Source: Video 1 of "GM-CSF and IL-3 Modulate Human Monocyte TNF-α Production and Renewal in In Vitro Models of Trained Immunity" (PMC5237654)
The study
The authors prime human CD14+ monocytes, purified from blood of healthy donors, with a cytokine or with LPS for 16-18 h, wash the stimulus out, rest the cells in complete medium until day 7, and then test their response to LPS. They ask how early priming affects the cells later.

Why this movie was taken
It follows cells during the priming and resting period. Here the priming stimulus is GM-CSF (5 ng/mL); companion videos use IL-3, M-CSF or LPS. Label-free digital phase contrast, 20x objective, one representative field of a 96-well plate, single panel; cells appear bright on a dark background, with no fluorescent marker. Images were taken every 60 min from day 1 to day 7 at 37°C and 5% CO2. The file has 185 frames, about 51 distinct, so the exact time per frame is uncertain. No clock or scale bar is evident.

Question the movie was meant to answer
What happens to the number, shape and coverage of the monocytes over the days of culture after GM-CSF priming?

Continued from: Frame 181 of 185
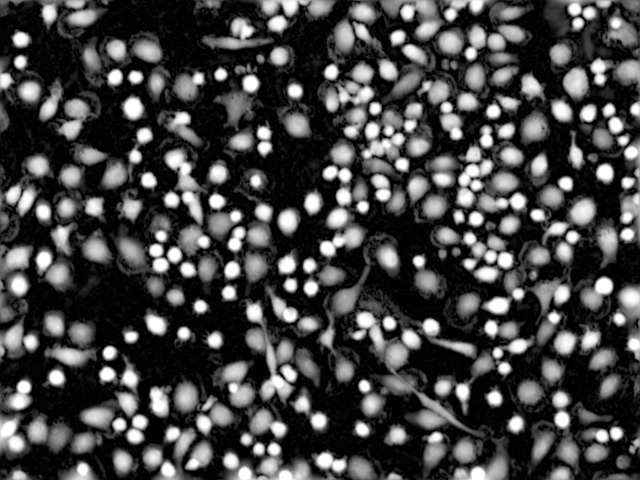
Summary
Human monocytes attach through integrins, crawl by actin protrusion and rear release, and can mature into larger macrophage-like cells. Brief GM-CSF exposure probably starts survival and growth programmes, though no signalling is visible here. The file holds 37 distinct images, so they are about 4 h apart if evenly sampled; times are approximate.

From day 1 to about day 2 (frames 1-30), cells stayed compact, single or in small clumps, at a steady number near 240. From then to about day 4 (frame 91), number rose to about 370, cells crowded locally, and a minority became enlarged teardrops and wedges. From about day 5.3 to 6 (frames 131-151), enlarged, lower-contrast cells with thin fringes became common. By day 7 (frame 181), about a third of roughly 430 cells were clearly enlarged, alongside many compact and some very long, thin ones.

Contacts formed and broke throughout. Even well-spread cells withdrew their fringes and moved, so maturation was partial and adhesion dynamic. Some death probably occurred: one tailed cell withered on the spot.

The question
Answered for this field. Number rises about 1.8-fold, mostly between days 2 and 4, then more slowly. The typical cell body doubles in area. Together these raise coverage about fourfold, from about 12% to nearly half. Shape diversifies from compact to tailed, fringed and spindle forms. The companion fields show this is not a general effect of culture or imaging: IL-3 gives a similar rise, M-CSF cells enlarge just as much without a rise in number, and after LPS cells stay small and number falls by about a quarter. Each is one field with no unprimed control, and no division could be followed, so the cause of the rise is unproven.

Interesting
1. Cell number rises after GM-CSF was removed. A proliferating subset is a serious candidate: all parts of the field end no lower than they began, the same rise occurs after IL-3, which shares the receptor beta chain, and some human monocytes can proliferate in culture (PMC2688256). The authors' legend calls it monocyte renewal. Net immigration or settling remains possible. The rise is near certain, its cause likely but unproven. Whole-well counts with EdU, imaging every 10-15 min and an unprimed control would test it.

2. Number and size can separate: M-CSF priming enlarges cells without more of them, whereas GM-CSF and IL-3 do both. Multiplication and macrophage-like growth may therefore be distinct programmes, with the persistent compact cells as a dividing or slow-maturing pool; they could also be contaminants such as lymphocytes. I am confident of the difference between these fields, unsure of its meaning. Tracking single cells, then staining for CD14, CD68, CD3 and Ki-67 with a viability dye, would separate these.

3. Crowds and knots form and dissolve repeatedly, and one extremely flat, lacy cell crawled from the lower-right corner almost to the centre in about a day and a half. Local chemokines plus weak integrin adhesion might balance grouping against crawling. The dynamics are clear, the mechanism is a guess. Chemokine-receptor or integrin blockade, with more frequent imaging and randomised-position controls, would test it.

